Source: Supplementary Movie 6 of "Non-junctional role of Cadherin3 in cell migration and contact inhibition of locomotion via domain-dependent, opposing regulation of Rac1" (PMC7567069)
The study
The authors use mesendoderm cells and tissue from gastrula-stage Xenopus laevis embryos to ask what the adhesion molecule Cadherin3 (Cdh3) does in cell migration and in contact inhibition of locomotion (whether a migrating cell stops or changes direction after touching another cell). They express truncated forms of Cdh3: ΔE-cdh3 lacks the extracellular domain, ΔC-cdh3 lacks the cytoplasmic domain.

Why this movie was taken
It belongs to a set of single-cell collision movies (wild type, each mutant alone, both together). Here the cells co-express ΔE-cdh3 and ΔC-cdh3. Mesendoderm was taken at stage 11.5, dissociated, and plated on fibronectin-coated glass in low calcium and magnesium medium, in which cells can migrate and collide but do not aggregate. Single panel, brightfield on an inverted microscope; no fluorescent marker is described. The printed clock runs from 0 to 20 min over 81 frames, about 15 s per frame, as in the methods (the movie legend says 30 s). Scale bar 20 µm.

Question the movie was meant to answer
How do single cells expressing both truncated forms move before and after they touch another cell, and does their direction change?

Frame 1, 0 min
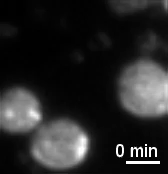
These are mesendoderm cells from the Xenopus gastrula, large yolk-filled cells that in the embryo crawl as a cohesive sheet over fibronectin on the blastocoel roof. Integrins, chiefly α5β1 (PMC2871791), grip the fibronectin while actin-driven protrusions pull the cell forward. Cdh3 (C-cadherin) normally joins contact to response in one molecule: its ectodomain binds a neighbour's cadherin, and its tail recruits catenins that link to actin and influence Rac and Rho signalling. In neural crest cells, N-cadherin contacts lower Rac1 and suppress protrusion at the contact, and the cell repolarises away (PMC4761371). Here ΔE-cdh3 supplies extra tails without ectodomains and ΔC-cdh3 extra ectodomains without tails. No removal of the cells' own Cdh3 is described, so the truncated forms probably act by competing with it; in other cells a free cadherin tail drives endogenous cadherins off the surface (PMC4728358). The test is whether a touched cell still changes course. Low calcium should also weaken cadherin binding, so cells can meet without clumping.

At the start the cells are rounded, roughly 25 to 35 µm across, with no broad lamellipodium resolved, although thin protrusions could be lost in the soft focus. Two cells already lie side by side, touching or nearly so, a third sits apart across open substrate, and a fourth just shows at the field edge. Intense patches mark the edge of two cells; these may be refractile yolk or thickened cortex, and without a described marker they cannot be read as Cdh3. One frame cannot show direction of travel.

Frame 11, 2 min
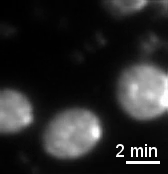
The two neighbouring cells part, and the central one is now travelling across the fibronectin toward the third cell. The outer cell's edge snaps back about 6 µm within the first 15 s, returns part way by 45 s, then retreats again and only wavers. The central cell moves about 10 µm in 2.5 min, becoming oval roughly along its path and cutting the gap to the third cell from about 25 to 15 µm. Its actin-driven front is probably gripping through integrins while the rear detaches, though no lamellipodium is resolved.

So fast a first step looks like elastic recoil when a weak attachment lets go, and the clean separation suggests that any adhesion was weak, as low calcium would favour. It could reflect contact repulsion, but their approach was not recorded, and the outer cell partly comes back, so no change of direction can be claimed. The intense patch lies on the central cell's leading side but on the retreating cell's rear, and it shifts and flickers, so it does not reliably mark the front. The third cell barely moves, so the coming encounter depends on the central cell.

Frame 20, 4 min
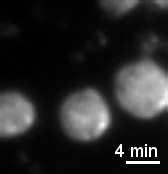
The central cell is still migrating and has nearly reached the third cell, but no contact is visible yet. It travels about 13 µm in a little over 2 min, faster than before, and the gap shrinks from about 15 to 5 µm. Movement is uneven: the cell first pushes its front forward a little, then advances little for about a minute. Its rear then draws in and the whole body shifts about 8 µm within the last 45 s, leaving it rounder with a blunt bulge at the front. This fits protrusion followed by contraction of the rear, probably by actomyosin as fibronectin grips release. Its neighbours barely move, which rules out stage drift, although a loosely attached cell could partly roll.

The path runs obliquely and swings 10 to 15° further past the third cell than before, so some veering comes ahead of any visible contact. It is therefore not evidence of contact inhibition, unless thin protrusions touched unseen. The intense patch now lies on the flank and nearly vanishes for a time, confirming that it does not mark the front.

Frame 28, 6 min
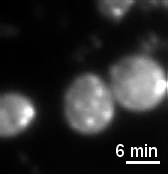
The central cell has now met the third cell, and neither recoils. The gap closes after about 75 s, though soft focus cannot distinguish touching membranes from a very narrow space. Until then the central cell advances about 4 µm obliquely, as before. After contact, it stops closing in and its front extends about 3 to 4 µm along the neighbour's flank. Its rear stays nearly fixed, stretching it into an oval about 36 µm long. Protrusion therefore continues but is redirected, probably with fibronectin grips still holding the rear.

This turn could be an early contact response, but a rounded neighbour blocking the path could also deflect the cell. The third cell shifts about 3 to 4 µm, partly toward the central cell, mostly after contact, and its far side draws into view. That probably reflects rear contraction, and it argues against immediate mutual repulsion. The outer cell's position is almost unchanged, so drift does not explain these movements. Whether the pair separates will be more telling.

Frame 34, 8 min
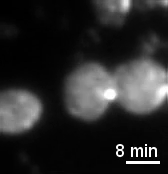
The central cell stays against the third cell and migrates along its flank instead of recoiling. Over about 90 s its body shifts roughly 7 to 8 µm in the direction taken after contact, with the largest step near the end. Its rear draws in about 8 µm, fitting the earlier guess of held rear grips, now probably released by actomyosin contraction. Loose particles lying ahead of it, still since the start, are dragged several micrometres sideways while its visible edge is about 15 µm away. A thin protrusion, from this cell or from the fourth cell beyond, probably reaches farther than the body suggests, though local flow is possible.

The central cell also bulges toward its neighbour, then narrows at the contact as the flank behind it pulls in. It may be protruding against the neighbour or held by a weak attachment; tailless ΔC-cdh3 ectodomains could contribute, but low calcium makes that uncertain. The third cell slips about 2 µm the opposite way, as if the pair pivots, which rules out uniform drift. The intense patch at the contact had wandered before, so it is not evidence of a junction.

The outer cell advances nearly 4 µm toward the central cell, so its initial withdrawal was not lasting avoidance. Contact has changed the central cell's course without separation, but simple obstruction remains possible.

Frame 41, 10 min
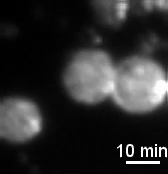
The central cell keeps migrating along the third cell's flank, so the course it took up after contact has now lasted about 4 min. It moves roughly 9 µm with no net approach or retreat. The rear leads at first, drawing in about 5 µm in 45 s while the front gains about 2 µm, and then front and rear advance together. This fits contraction releasing fibronectin grips, followed by steadier crawling. The rounder body also fits release of that tension.

The contact persists throughout, though the third cell has little net movement. Any attachment must therefore slip or be remade as the central cell passes, and the third cell shows no clear retreat. A physical obstacle could still be steering the central cell.

The outer cell briefly bulges toward the central cell, retracts, then shifts about 5 µm sideways, widening the gap between them. No visible contact precedes this, so it is probably spontaneous. Bright patches lie on the same side of touching and isolated cells, suggesting illumination rather than junctions.

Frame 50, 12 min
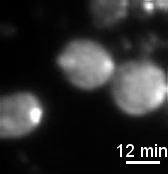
The central cell begins to disengage from the third cell, and the side facing away from the contact becomes active. A blunt point rises there early, subsides, then returns and extends clearly by 12 min, probably an actin-driven protrusion. The body moves about 7 µm, in two steps with a slow phase between, still mainly along the course taken after contact but now turning slightly away from the neighbour.

During the second step the third cell slips 2 to 3 µm the opposite way, and the broad contact shrinks to one corner. A thin bridge or a narrow gap would look alike here, so separation is not certain. The opposed movement suggests a weak attachment giving way as the cells pull or slide past each other.

A second neighbour now matters. The fourth cell lies across the path ahead, and its visible edge is only about 12 to 13 µm from the central cell during the slow phase, with loose particles and faint material between them. No contact is resolved, but a thin process could bridge that space.

Protrusion away from a touched neighbour is expected in contact inhibition of locomotion, but several minutes passed before it appeared, so it could also be spontaneous or prompted by the cell ahead. The outer cell shifts about 3 µm without visible contact, showing that these cells also move unprompted.

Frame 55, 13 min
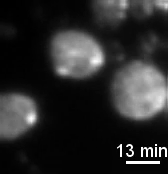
The central cell has now separated from the third cell and migrates away, opening a gap of about 8 to 10 µm. For the first 30 s it barely advances and its pointed protrusion blunts. A broader front then spreads on the side facing away, while the opposite corner stays drawn out toward the neighbour. That corner next pulls back 3 to 4 µm in 15 s, faster than the front advances, and the body has moved about 7 µm within 45 s. Actin-driven protrusion probably loaded a weak last attachment, whose release let actomyosin contract the rear. The third cell slips only 1 to 2 µm the other way, so most of the movement belongs to the central cell.

Protrusion and travel away from a touched neighbour fit contact inhibition of locomotion, which would imply that the two truncated forms together do not prevent it. However, contact lasted about 7 min, against about 3 min for the colliding pair in the study's wild-type movie, and weak adhesion plus spontaneous turning remains possible. The fourth cell, still about 12 µm off, could also have deflected it, although the new heading points more directly away from the third. The outer cell also draws back about 3 µm without visible contact.

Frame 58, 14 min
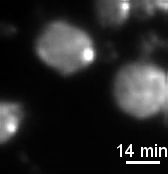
The central cell keeps migrating almost directly away from the third cell, so its departure is more than recoil as the last attachment broke. Its body moves about 8 µm in 45 s, in nearly equal steps, and the gap widens from about 10 to 16 µm. The front gains slightly more than the rear, so the cell lengthens, fitting actin-driven protrusion with the rear following by contraction. A lower corner stays almost fixed on the substrate while the body passes it, becoming a blunt point. It is probably a fibronectin grip not yet released.

The third cell barely moves, which rules out drift and mutual repulsion at this stage. Sustained travel away strengthens the case for contact inhibition of locomotion, but the long delay still allows a spontaneous turn.

The outer cell also withdraws about 8 to 10 µm, mostly in the last 30 s, without visible contact. Much of it lies outside the field, so an unseen collision is possible. Fast retreat alone therefore does not prove a contact response.

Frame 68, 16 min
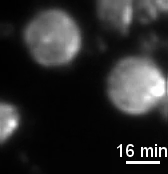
The central cell still migrates away from the third cell, but more slowly, and it loses the corners that had tied its rear to the substrate. Its body moves about 9 µm in 2.5 min, nearly along the line directly away from the third cell, compared with 8 µm in 45 s before. In the first half its front gains about 5 µm while the rear, with its lower point held on the fibronectin, follows by only 2 to 3 µm. In the second half the rear draws in about 8 µm. The body pulls out of the lower point, leaving a faint trace before it vanishes, which supports the earlier reading of a held grip now released. The corner facing the third cell is also drawn out, then retracts, and the cell becomes nearly round. Protrusion therefore runs ahead first, and rear contraction probably catches up once the grips let go.

The third cell shifts about 3 to 4 µm toward the departing cell, mostly in the first minute, so the gap even narrows briefly before growing to about 22 µm. Avoidance is therefore one-sided. The central cell's persistence fits contact inhibition, but persistence alone does not show that contact triggered its turn. The outer cell merely wavers.

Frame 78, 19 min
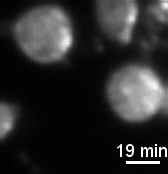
The central cell keeps migrating away from the third cell after a slow phase, and late in the interval it regains a front. It creeps about 3 µm at first, with a small point briefly drawn out and retracted on the side facing the third cell. A blunt bulge then forms on the opposite side, and the body moves almost another 3 µm in the last 30 s. Actin-driven protrusion probably restarts there while the rear contracts. A faint strip comes to span the space between this front and a particle at the field edge, possibly a thin lamella ahead of the body. A faint spur stays fixed on the substrate as the body passes, probably a retraction fibre still gripping fibronectin.

The gap widens to about 29 µm, partly because the third cell stops following and shifts about 4 µm, more sideways than away and mostly within one minute. Faint material at the field edge lies against its far side by then, so another cell may be moving it; this is weak evidence for mutual avoidance. The fourth cell, at the field edge since the start, creeps about 7 µm further in without visibly touching either, and the outer cell again wavers. Persistent departure still fits contact inhibition, but one slow encounter cannot exclude spontaneous turning.

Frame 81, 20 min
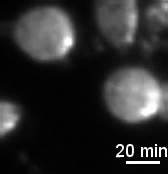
The central cell's departure stalls. Its pointed leading end stays almost fixed on the fibronectin, while the side facing the third cell bulges back by only about 1 µm, so the restarted front does not produce another step. Contraction and grip release at the rear are probably not keeping up with protrusion, consistent with the stop-and-go migration seen earlier.

The third cell shifts about 1.5 µm, slightly narrowing the gap to about 27 µm, which weakens the case for mutual avoidance. Its far side still abuts faint material at the field edge. That material could be another cell or a trailing process, so a second influence is possible. Other partly visible cells advance 1 to 3 µm without visible contact.

Overall, contact is followed by redirection and slow separation without lasting adhesion. This is compatible with contact inhibition when both truncated Cdh3 forms are present, but one encounter cannot prove that they restore it or exclude obstruction, the nearby fourth cell and spontaneous turning.

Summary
Mesendoderm cells grip fibronectin through integrins, advance by actin-driven protrusion and probably free the rear by actomyosin contraction. Here extra Cdh3 ectodomains and tails sit on separate molecules, probably competing with the cells' own Cdh3, and low calcium weakens adhesion. The central cell parts from its outer neighbour at the start, then travels about 27 µm obliquely toward the third cell, meeting it at about 6 min. It neither recoils nor stays stuck: its course turns by roughly 40°, some of it just before visible contact, and it slides along the third cell's flank until about 12 min. A point then extends on its free side, the contact shrinks to one corner, and shortly after 13 min the cells separate. The central cell leaves quickly until 14 min, then in slower steps as its held points release, and stalls by 20 min about 27 µm from the third cell. The third cell moves little, and the outer cell wavers without visible contact.

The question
The movie answers this partly. The central cell migrates before contact (0 to 6 min), changes direction around contact (6 to 8 min) and turns again as it leaves (12 to 14 min). Its final heading differs from its approach by 90 to 100°, and it keeps moving away until about 19 min. Direction therefore clearly changes, as contact inhibition of locomotion predicts. The cause is less clear: contact lasts about 7 min, and the cell could be deflected by the third cell as an obstacle, by a fourth cell only 12 to 13 µm ahead when it turns, or turn spontaneously. In the study's other movies, one wild-type pair parts after about 3 min with both cells moving off, while the ΔC-cdh3 example stays in contact for about 11 min, among several cells, and the ΔE-cdh3 example for over 15 min. This pair falls between, but single examples cannot show that the two forms together restore the response; that needs many scored collisions.

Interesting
First, the turn has two stages, sliding and then departure, with speed rising from about 4 to 10 µm/min at separation. Contact might redirect protrusion slowly while tension builds and is then released. The sequence is clear, the mechanism a guess. Imaging actin and Rac activity, and comparing collisions with inert and cadherin-coated beads, would separate signalling from obstruction.

Second, the response is one-sided: the third cell hardly moves at separation, unlike the wild-type pair. It may be weakly polarised, or held by the material beside it at the field edge, possibly another cell. I am confident of the asymmetry but not of its cause. A wider field and scoring of both partners' polarity beforehand would test this.

Third, the cells travel while nearly round, leaving fixed points and a faint spur behind (14 to 19 min), probably retraction fibres. Loose particles ahead of the central cell move while its visible edge is still about 15 µm away (around 7 min), so thin lamellae probably extend beyond the body, and cells may touch before contact is visible. Confidence is moderate, since flow or the fourth cell could move them. Membrane labelling with TIRF imaging, plus integrin or myosin inhibition, would show how they crawl.

